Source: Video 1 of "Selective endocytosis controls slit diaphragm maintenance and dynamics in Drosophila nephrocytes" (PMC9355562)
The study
The authors use larval garland cell nephrocytes, podocyte-like filtering cells of the fly, to study how the slit diaphragm (the protein complex guarding the filtration slits) is maintained, and test what endocytosis does in it.

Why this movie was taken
It is part of the basic description of the tagged line, with no RNAi or drug treatment. GFP was inserted by genome editing at the C-terminus of the endogenous sns gene (fly nephrin, a main slit diaphragm protein), so green reports nephrin. The nephrocyte was dissected, mounted live in Schneider's medium with 1% low-melting agarose and filmed by confocal microscopy with autofocus. Single panel, a tangential section grazing the cell surface; in such sections slit diaphragm proteins appear as fingerprint-like lines. Printed clock 00:00 to 00:44, read as 44 min because the caption gives elapsed time in minutes; the frame interval is not stated. Scale bar 5 µm.

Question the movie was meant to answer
What does the nephrin-GFP pattern at the surface of a living nephrocyte do over tens of minutes?

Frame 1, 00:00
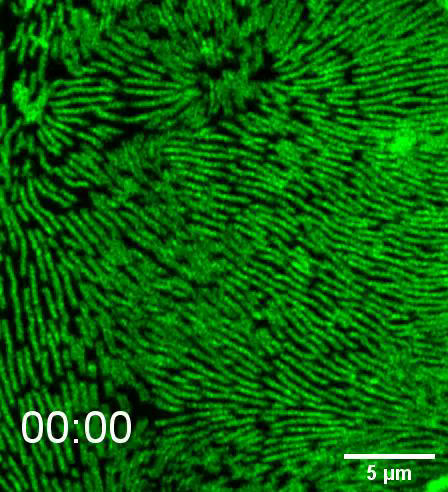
The garland nephrocyte cleans the fly's haemolymph: its plasma membrane folds inward into a labyrinth of channels, and slit diaphragms span the narrow channel mouths beneath a basement membrane. In other work, fly nephrin (Sns) pairs with the Neph1 homologue Kirre across each slit, joining two stretches of membrane of the same cell, and small proteins that pass are taken up by endocytosis from the channel walls. Nephrin itself might be recycled that way. Because GFP is fused to the endogenous protein, the movie can test whether this filter is a fixed scaffold or is remodelled in an untreated cell.

At the start the cell carries a dense, well-formed filter. Nephrin is concentrated in separate lines, each marking a slit, roughly half a micrometre apart and aligned with their neighbours over several micrometres. Alignment is local: domains of different orientation meet, lines fan out from a few foci, and many end at small nephrin-poor gaps, probably slit-free membrane or surface dipping out of the section. Where lines blur together, slits are probably packed too tightly to resolve or lie slightly out of focus. A few brighter patches could be nephrin clusters or steeply tilted membrane. One frame cannot show turnover; the gaps and line ends are landmarks for detecting movement.

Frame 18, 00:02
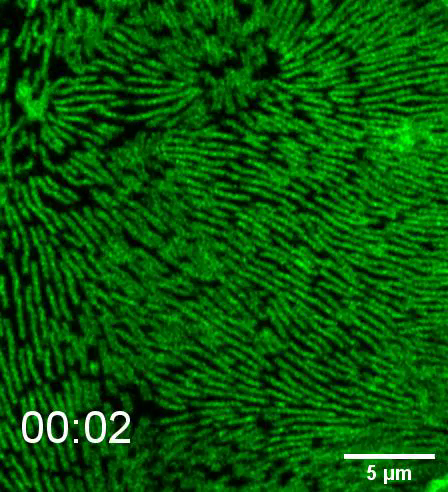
The filter holds its architecture over these two minutes: individual slits keep their course, neighbours and ends. Around the bright nephrin patch where slits fan out, the same lines still converge, and the nephrin-poor gaps between domains keep their places, with no slit clearly splitting, joining or disappearing. Nephrin is therefore not drifting freely in the membrane at this timescale. Its binding partners across the slit, and probably links to the cortical actin beneath, hold it in line. That does not rule out turnover, since single molecules could be endocytosed and replaced while each line keeps its shape.

Some blurred areas, such as the one beside the fan, briefly resolve into short, tightly packed lines, which supports the earlier reading that they contain slits. The brighter patch within the aligned domain becomes more diffuse, but brightness and sharpness also vary with focus, so this is not evidence of nephrin loss.

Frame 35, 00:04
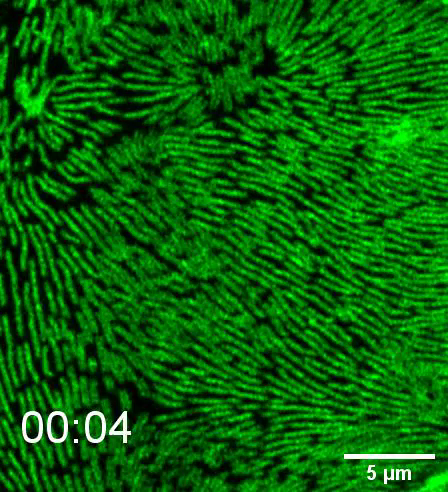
The filter again keeps its layout, now over about four minutes. The slits fanning from the bright nephrin patch keep their order, bends and free ends, and the nephrin-poor gap beneath them stays open. The short, curved slits at the fan's edge shift slightly in outline, but none clearly splits, fuses or retracts. Free ends and domain borders might be expected to remodel first, so their persistence suggests that they too are anchored, probably by adhesion across the slit and by the cortex.

The blurred area beside the fan repeatedly resolves into fine, closely spaced lines running across the direction of the neighbouring slits. It is therefore probably a small domain of tightly packed slits with its own orientation, rather than diffuse nephrin. Nephrin signal is stronger across almost the whole surface at the end, in fan, patches and lines together; such a uniform rise fits better focus than new nephrin delivery. Molecular exchange within the stable lines remains untested.

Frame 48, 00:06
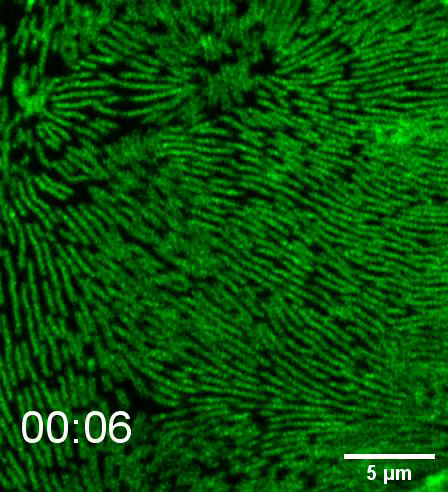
The slit pattern still holds at about six minutes. Slits converge on the same foci, and the larger nephrin-poor gaps between domains persist, so adhesion and cortical anchoring still seem to outlast any exchange of nephrin within the lines.

Nephrin signal falls over nearly the whole surface by the end, in lines and patches alike. This reverses the earlier rise and supports focus, rather than delivery or removal of nephrin, as the cause of both. The bright patch in the aligned domain loses its compact core and spreads into a weaker, uneven area. It also became diffuse and recovered earlier, which favours a small fold or tilted piece of membrane crossing the section over a cluster being endocytosed, though local nephrin movement is not excluded.

Below this patch, a narrow cleft between offset slits becomes less distinct. The slits there may have shifted closer, but with the weaker, noisier signal I would not call it joining unless it persists.

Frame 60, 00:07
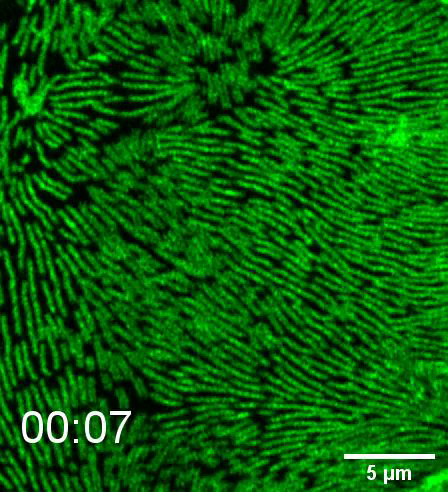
The filter keeps its layout through this minute, and the one possible rearrangement is not borne out. Below the bright patch in the aligned domain, the narrow cleft between offset slits is distinct again, so the slits did not join there; its earlier fading was probably a focus effect. The bright patch also regains its compact core in the same place. That fits a fixed fold or steep piece of membrane moving through focus better than an endocytosed nephrin cluster, although renewed local clustering is not excluded.

Even very small pieces of the filter persist. The short nephrin segment isolated in the gap where domains meet keeps its place and length, so an isolated slit fragment can apparently stay anchored without close neighbours on either side, at least for minutes. Nephrin signal recovers across lines and patches together, again pointing to focus rather than delivery. Between the domains, blurred areas resolve into short lines and blur again, without lasting rearrangement.

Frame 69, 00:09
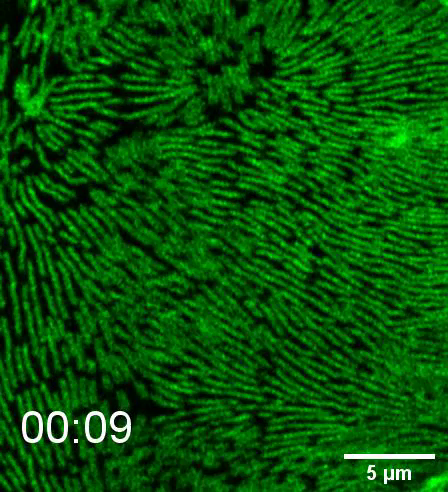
The filter still holds its layout at about nine minutes. At the border between the steep slits and the broad aligned domain, the isolated nephrin segment and the gap around it persist, and the long cleft through the middle of the aligned domain stays open. Neighbouring slits have neither closed over these spaces nor grown into them, which suggests that free ends are held in place and not continually extending.

Just above the isolated segment, a blurred wedge of nephrin briefly resolves into several short parallel slits, then blurs again as signal weakens across most of the surface. This extends the packed-slit interpretation to another domain border and again fits focus better than assembly and disassembly.

Toward the far end of the aligned domain, a small patch of irregular, looped nephrin becomes diffuse. It is probably folded membrane leaving the section; internalisation is possible, but the fading alone cannot show it.

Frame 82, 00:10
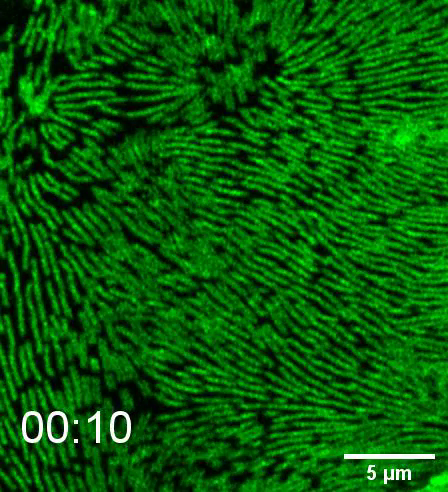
The filter keeps its architecture to about ten minutes, even as the visible surface moves slightly. The fan's focus, the nephrin-poor gaps around the neighbouring focus and the bright patch in the aligned domain all shift the same way by roughly 0.2 µm, less than half the slit spacing. Because slits keep their order, bends and ends relative to one another, this is probably the whole cell drifting in its mount, not nephrin flowing through the membrane.

The short nephrin pieces beside the fan and the isolated segment at the domain border travel with their surroundings, so even they behave as parts of one coherent surface. Nephrin signal dips everywhere and then recovers without any slit being lost, again fitting focus. As it sharpens, the blurred area beside the fan shows the same fine crosswise lines as before, strengthening the case for a persistent domain of packed slits. Molecular exchange within the lines remains invisible here.

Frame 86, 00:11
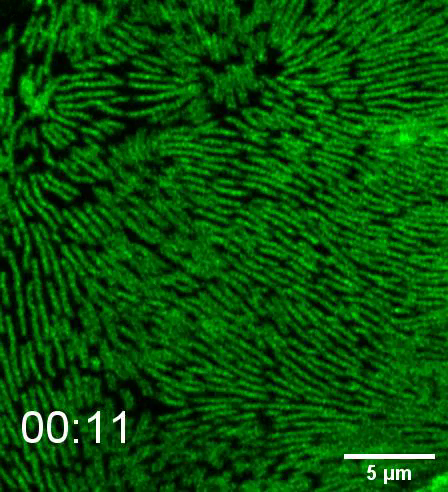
The filter keeps its architecture at about eleven minutes: the fan, the neighbouring focus with its nephrin-poor gaps, and the long central cleft all persist, and the slits between them keep their order and course. The isolated nephrin segment at the domain border also remains, still separated from the slits around it.

The lower half of the surface loses contrast. The wedge of short slits above the isolated segment blurs again, and a small nephrin-poor gap within the aligned domain becomes faint, although a similar gap farther down stays visible. The slits beside the faint gap keep their course, so I would not call it closure unless it lasts.

Meanwhile the bright patch in the aligned domain looks more compact as nephrin signal weakens around it. Such uneven changes fit a curved, folded surface shifting slightly through focus, with the patch at a different depth from its neighbours, although local nephrin clustering remains possible.

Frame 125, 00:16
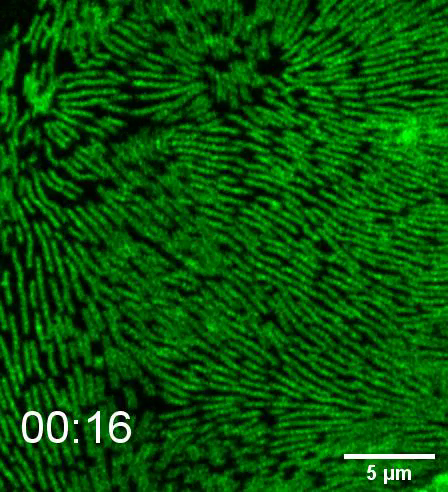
The filter still keeps its architecture at about sixteen minutes, through the longest interval so far. The fan, the neighbouring focus with its nephrin-poor gaps, the long central cleft and the isolated segment all persist, and the slits between them keep their order. The gap in the aligned domain that had become faint is distinct again, so it did not close.

The clearest local changes are among the steep slits, near the border with the aligned domain. One slit gains a brighter nephrin spot at about 13 minutes that is still there at 16, and the small gap above a compact nephrin spot nearby becomes sharper. These changes outlast the usual flicker, so slight local nephrin redistribution is possible. However, the slits around them also become crisper, and a small shift in depth could explain both. Neither change reroutes a slit, so any exchange or trafficking here leaves the scaffold intact.

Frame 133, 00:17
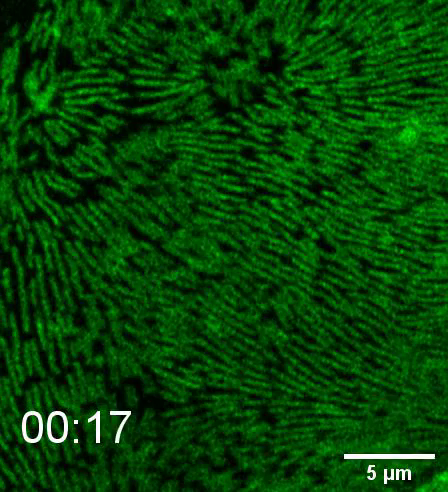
The filter keeps its architecture at about seventeen minutes, and the nephrin enrichment on one steep slit outlasts a drop in signal. Nephrin dims by about a fifth across the whole surface, yet this spot remains some 1.6 times brighter than the bright parts of slits around it, as before. Dimming that spares the ratio points to focus or detection rather than nephrin removal, and makes the enrichment more likely to be a real local accumulation. The compact spot below the small gap stands out less, while the gap stays open and the slits around it keep their course.

Before the drop, the wedge above the isolated segment and the block of short slits beside it resolve into parallel lines, then blur again, so packed slits there remain the likeliest reading. The isolated segment survives within its gap. At the fan's focus, the bright patch keeps two arms around a dark notch, as at the start. That fits slits meeting over a fold or pit, although a dense nephrin cluster could look similar.

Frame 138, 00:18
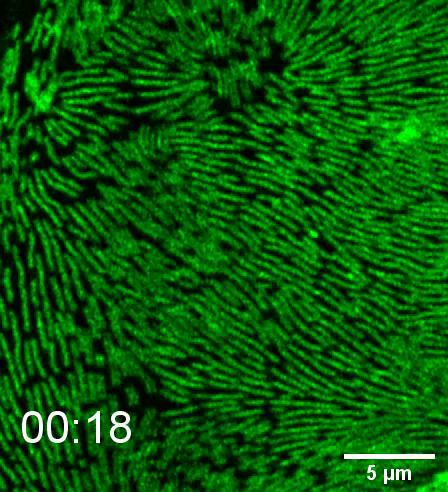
The filter keeps its architecture at about eighteen minutes, and nephrin signal returns to the same slits that had dimmed. Lines that were faint a minute earlier reappear with the same courses, offsets and free ends, and the gaps between them are unchanged. Slits rebuilt after a real loss would be unlikely to match so exactly, so the dip was almost certainly a loss of focus.

Among the steep slits, the compact nephrin spot below the small gap stands out again in the same place, so it was hidden and not removed. It is probably a very short slit piece or a stable cluster. A small bright spot also appears beside a nephrin-poor gap in the aligned domain. It could be nephrin in a vesicle or a local cluster, but one appearance amid sharper focus cannot show trafficking.

The fan's bright patch keeps its two arms and dark notch as signal returns, so its fold-like form does not depend on the dimming. Beside it, the fine crosswise slits resolve once more.

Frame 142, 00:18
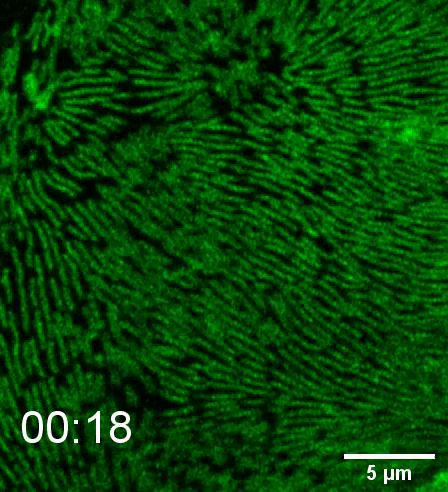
The filter keeps its architecture within this clock minute while nephrin signal drops by about a fifth across the surface. The slits in the lower aligned domain become faint and grainy but keep their course, and the cleft interrupting them stays open. Removing nephrin from every slit in under a minute without disturbing the pattern is implausible, so this is probably another loss of focus; the drop is somewhat deeper toward the far end of the aligned domain, as on a curved or tilted surface.

The small bright spot beside the gap in the aligned domain dims with its neighbours but remains visible in the same place. It has therefore outlasted one change of focus, which fits a nephrin cluster or slit end better than a vesicle leaving the surface.

The fan's bright patch dims along with the slits and keeps its two arms, so it still fits a steep fold carrying nephrin, or a dense cluster. The fine crosswise slits beside the fan blur again.

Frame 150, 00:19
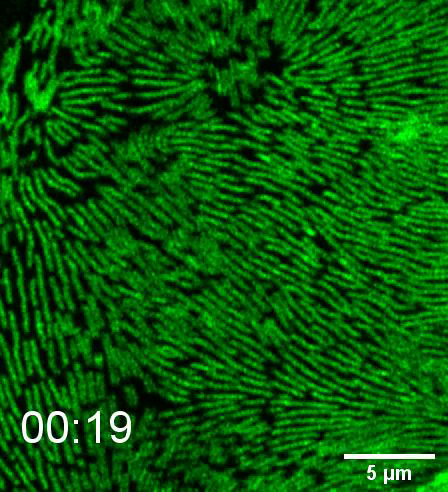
The filter comes back into view unchanged at about nineteen minutes. In the lower aligned domain, faint slits sharpen in two steps along the same courses, with the same offsets and the same interrupting cleft. The blurred strip toward the cell's edge resolves last, into slits continuous with their neighbours. That fits a curved surface returning to focus, and again argues against slits being dismantled and rebuilt.

The nephrin spot beside the gap in the aligned domain brightens again with its neighbours. Having stayed in place through dimming and recovery, it is more likely a cluster or slit end held in the surface than a departing vesicle. The gap next to it is now clearly oblique. The compact spot among the steep slits also stays in place.

The fan's bright patch regains brightness and still has two arms around a darker notch, as expected if slits meet over a fixed fold or pit. Nephrin exchange within the lines remains untested.

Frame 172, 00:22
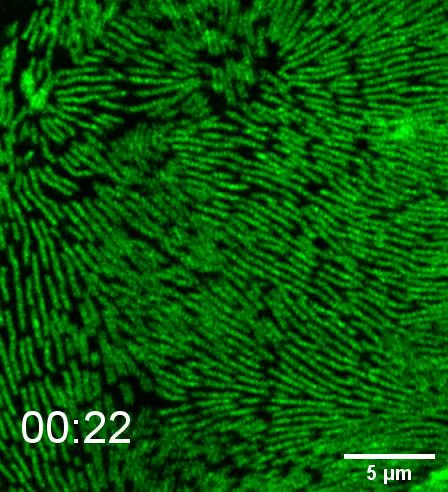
The filter keeps its architecture at about twenty-two minutes, but one small nephrin accumulation may really have changed. The bright spot beside the gap in the aligned domain weakens after about 20 minutes and no longer stands out at 22, although the neighbouring slits are sharp and the gap is now a compact, round hole. The spot had stayed visible through earlier dimming, so focus alone explains its loss less easily. The nephrin could have been internalised, dispersed along the slit or moved slightly in depth; a single plane cannot separate these.

At the border with the steep slits, by contrast, the compact spot below the small gap and the isolated segment persist, shifting slightly with their surroundings as the cell drifts. The brighter spot on one steep slit also remains where it was, about nine minutes after it appeared, so some local nephrin enrichments last within the scaffold. Any turnover at the other spot leaves the slits beside it in place.

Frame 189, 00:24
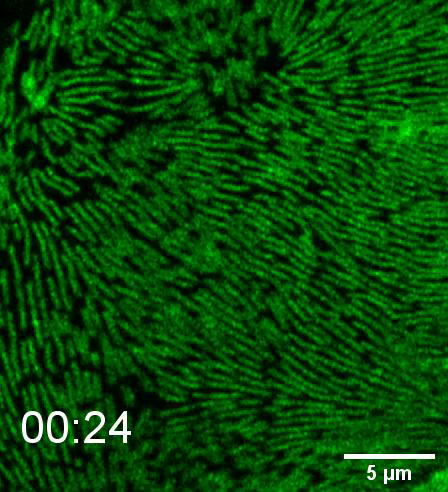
The filter keeps its overall architecture to about twenty-four minutes, but small nephrin-poor gaps are growing. The clearest lies beside the crosswise slits near the fan, where small dark breaks join into one gap that widens from about 0.6 to 0.8 µm² after 21 minutes. In the aligned domain, the round hole seen at 22 minutes lengthens into an oblique wedge; a similar oblique form was present at 18 to 20 minutes, so part of this change is reversible. Slits along the wedge look more curved, with a brighter nephrin streak beside it. Below the bright patch, the narrow cleft, already present earlier, widens slightly.

These changes persist while nearby slits are sharp. Slit ends could have retracted or bent aside, perhaps through local nephrin endocytosis or cortical tension, but a pit or fold tilting through the section could look the same.

The late dimming across the surface leaves the fan and its neighbouring focus in place, so it again fits focus or a small depth shift.

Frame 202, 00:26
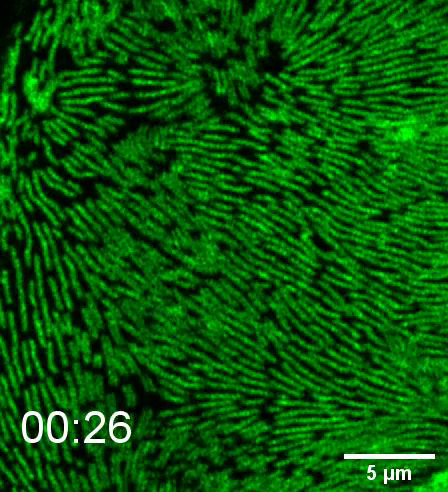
The filter keeps its architecture to about twenty-six minutes, and the dimmed slits return along their old courses. In the lower aligned domain, nephrin signal rises, dips slightly and rises again while bends, free ends and offsets are preserved, as expected if focus is varying over an anchored scaffold. The blurred area toward the far end of this domain resolves at times into very fine, radiating lines, so it probably contains tightly packed or tilted slits and not diffuse nephrin.

The small gaps seen earlier stay open now that their neighbours are sharp. Beside the oblique wedge, the nephrin streak resolves into a compact spot again, within about 0.3 µm of the one lost at 22 minutes. It may be the same cluster or slit end back in view, or nephrin gathering again at that site. The cleft below the bright patch also persists, leaving retraction and a tilting fold equally possible. Any remodelling stays confined to about a micrometre and does not spread to neighbouring slits.

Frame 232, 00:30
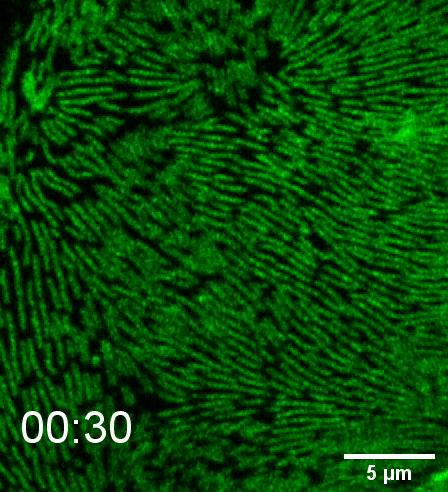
The filter keeps its architecture to about thirty minutes, now roughly half an hour of anchoring without drug or RNAi. Among the steep slits, individual lines keep their order, free ends and staggered breaks, and the isolated segment stays alone in its gap at the domain border. Nephrin signal recovers at 28 minutes before weakening nearly everywhere by 30, which fits focus. The brightest moments have also fallen by about 15% since the start, in all structures alike, so some bleaching is likely.

The compact spot persists, but the small gap above it looks wider and darker from about 28 minutes. Neighbouring slit ends may have pulled back slightly, or nearby membrane may have tilted out of the section.

In the aligned domain, the wedge stays open and the nephrin spot beside it holds its place, so its return is lasting. The cleft below the bright patch becomes faint by 30 minutes, which favours a shallow fold changing depth there. Molecular turnover within these stable lines remains untested.

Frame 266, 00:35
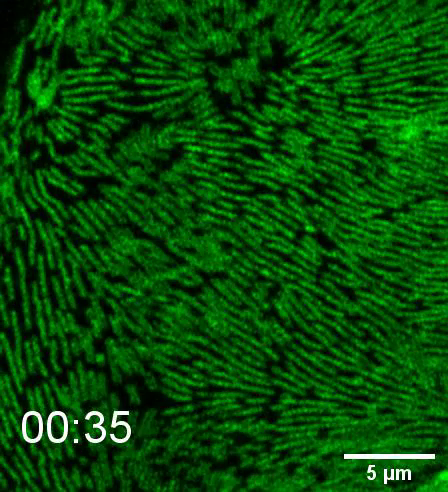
The filter keeps its architecture to about thirty-five minutes, but the fan's lower edge now gives one of the better cases for local remodelling. The short slits there bunch together, and a nephrin spot at their tips brightens from about 32 minutes. The dark channel beneath them, present from the start, becomes a rounder hole without a clear gain in area. Both changes persist at 35, through the dimming at 33 and its recovery. Slit ends may have bent or gathered, through cortical tension or local nephrin clustering, though folding membrane could look the same. Beside the crosswise slits, the nephrin-poor gap widens to about 1 µm².

The long slits of the fan keep their order, and the isolated segment and compact spot persist, all shifting together by roughly 0.3 µm as the cell drifts. In the aligned domain, the wedge stays open and the cleft below the bright patch is distinct again; its fading at 30 minutes was not lasting closure. The compact gap beside the patch enlarges.

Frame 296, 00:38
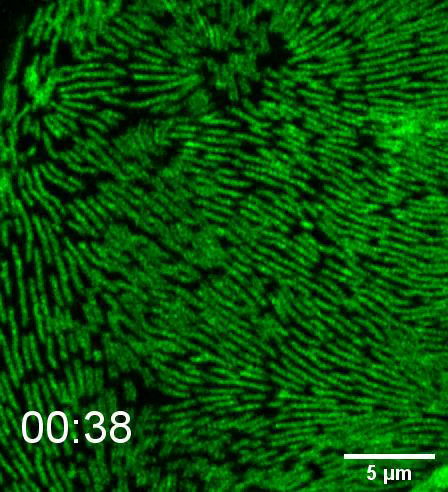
The filter keeps its large-scale architecture to about thirty-eight minutes, while small gaps within the aligned domain become more numerous. Beside the bright patch, the compact nephrin-poor gap turns irregular, and further breaks interrupt the slits around it, some visible from about 36 minutes. As the blurred area nearby resolves into short slits with breaks between them, part of this may be better focus. Local retraction or rearrangement of slit ends remains possible, but the bright patch also spreads toward these breaks, as a tilting fold would look. The cleft below it stays open.

Farther along, the bright nephrin spot beside the oblique gap persists through the interval, so it is a lasting enrichment at that site. Beneath the fan, the hole keeps its size and the bunched slits above it keep their bright tip. The gap at the edge of the neighbouring focus widens, while blurred nephrin inside that focus resolves into short slits, so this centre too probably contains ordered diaphragms. The isolated segment and compact spot persist.

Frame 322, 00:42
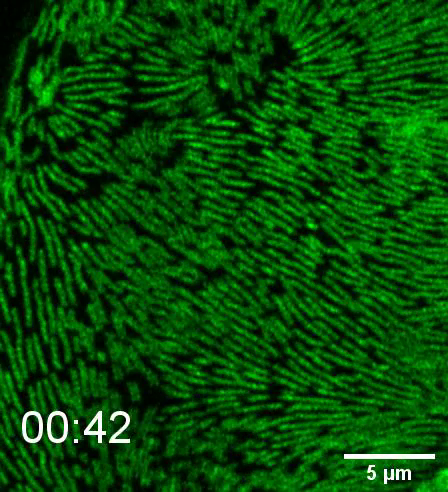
The filter keeps its architecture to about forty-two minutes, and even its smallest pieces stay in place. The compact spot and isolated segment at the domain border hold their positions relative to nearby slits while the whole surface drifts by roughly a quarter of a micrometre. At about 39 to 40 minutes the isolated segment looks hollow, as it did at 18 to 20 minutes, and it is nearly twice as wide as a single slit. It is therefore probably two very short slits side by side or a tiny loop, close to the resolution limit.

The hole beneath the fan is unchanged. Beside the bright patch, the irregular gap persists and two smaller rounded holes now lie below it, one where slits were already broken and one that becomes distinct only in the last few minutes, with curved nephrin between them. Slit ends bending or retracting around small pits could produce this, as could folded membrane changing depth. A bright spot inside the neighbouring focus at 42 minutes might be a cluster or vesicle, but one appearance cannot show trafficking.

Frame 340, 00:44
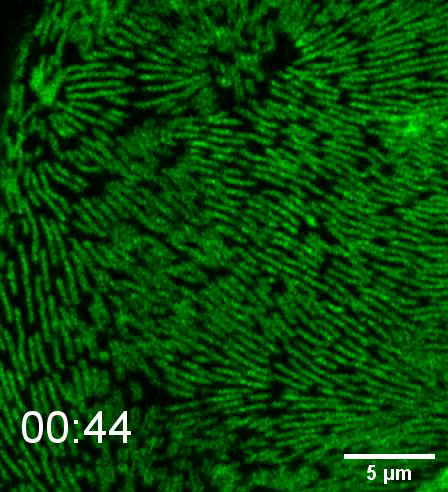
The filter ends the recording at forty-four minutes with its architecture intact. The fan, the neighbouring focus, the long central cleft, the isolated segment and the hole beneath the fan all persist, with slits in the same order. Nephrin signal peaks at about 43 minutes and then weakens nearly everywhere while the slits keep their courses, as focus changes would produce.

The small gaps outlast this dimming. Beside the bright patch, both rounded holes and the larger gap above them stay open to the end, and the gap at the edge of the neighbouring focus widens to more than 2 µm². Lasting retraction or bending of slit ends therefore remains plausible, although folded membrane slowly changing depth could also persist. The nephrin spot inside the neighbouring focus dims with its surroundings but can still be made out. The spot beside the oblique gap persists and is probably a stable cluster or slit end.

Untreated slits therefore stay anchored for tens of minutes, with possible changes confined to about a micrometre or two. Nephrin could still be endocytosed and replaced within each line; photobleaching or pulse-labelling would be needed to show it.

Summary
The garland nephrocyte filters haemolymph through narrow slits in its surface. Nephrin (Sns) marks these slits as lines and, from other work, bridges them with Kirre. Over 44 minutes without treatment, the filter kept its architecture. At 00:00 it formed domains of aligned slits, with slits fanning from a few foci. The same fan, foci, main domain borders and isolated segment were recognisable at 00:09, 00:18, 00:26 and 00:44. The whole surface drifted together by about 1 µm, while away from the cell edge its parts moved relative to one another by no more than about 0.05 µm. Slits that dimmed repeatedly, as around 00:18, returned along the same courses, so focus explains this better than nephrin loss and replacement; a slower dimming of about a fifth fits bleaching. Adhesion across the slit probably anchors the pattern, with help from the cytoskeleton, to which slit proteins are linked (PMC10546876). Local change was modest but progressive: a gap beside the crosswise slits grew from about 0.5 to 1.1 µm², mostly after 00:21, the gap beside the neighbouring focus from about 1.4 to 2.4 µm², and holes appeared near the bright patch by 00:42. Beneath the fan, short slits bunched around a gap that was there from the start. Retraction of slit ends and tilting membrane remain possible explanations.

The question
Over tens of minutes, the nephrin pattern persists: the slits neither flow, dissolve nor reorganise on a large scale. The movie answers this clearly for slit layout, as the order of the fan's slits and the isolated segment show at 00:00, 00:18, 00:26 and 00:44. It answers only partly for local remodelling. Gaps widen or appear within a micrometre or two, but one shifting focal plane cannot separate rearranged slits from tilted membrane, and a new image only about every half minute would miss fast events. It does not address molecular turnover. Other work argues that slit proteins are endocytosed and recycled in nephrocytes (PMC8111712), and this could happen within an unchanged line. Stability of the pattern is therefore not evidence that the protein is static.

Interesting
1. Nephrin-poor gaps grow from about 7% to 9% of the surface, mostly after 00:20, although contrast between slits and background hardly changes. Slit ends may retract, or the dissected cell may be slowly changing shape: the visible cell edge creeps inward by roughly 0.2 µm, and another untreated cell of the study, filmed in cross-section, becomes rounder and rougher in outline after about 45 minutes. I am fairly sure of the change but unsure of its cause. Z-stacks with a membrane marker, at lower light dose and with blocked endocytosis, would help.

2. Nephrin spots last for many minutes at fixed sites. One on a steep slit appears at 00:13 and fades after about 00:30; one beside the wedge fades at 00:22 and is back by 00:26 for the rest of the movie. They could be local clusters or slit ends, or steep membrane. I am confident that they are there, less so that nephrin gathers and leaves. Imaging Kirre and a clathrin marker with nephrin would help.

3. An isolated nephrin segment, about a micrometre long, persists throughout. Slits may be anchored individually, without close neighbours. I am fairly sure it persists; it looks hollow at several times, so it is probably two very short slits or a tiny loop. Super-resolution imaging with Kirre would show its structure, and photobleaching it would reveal nephrin exchange.

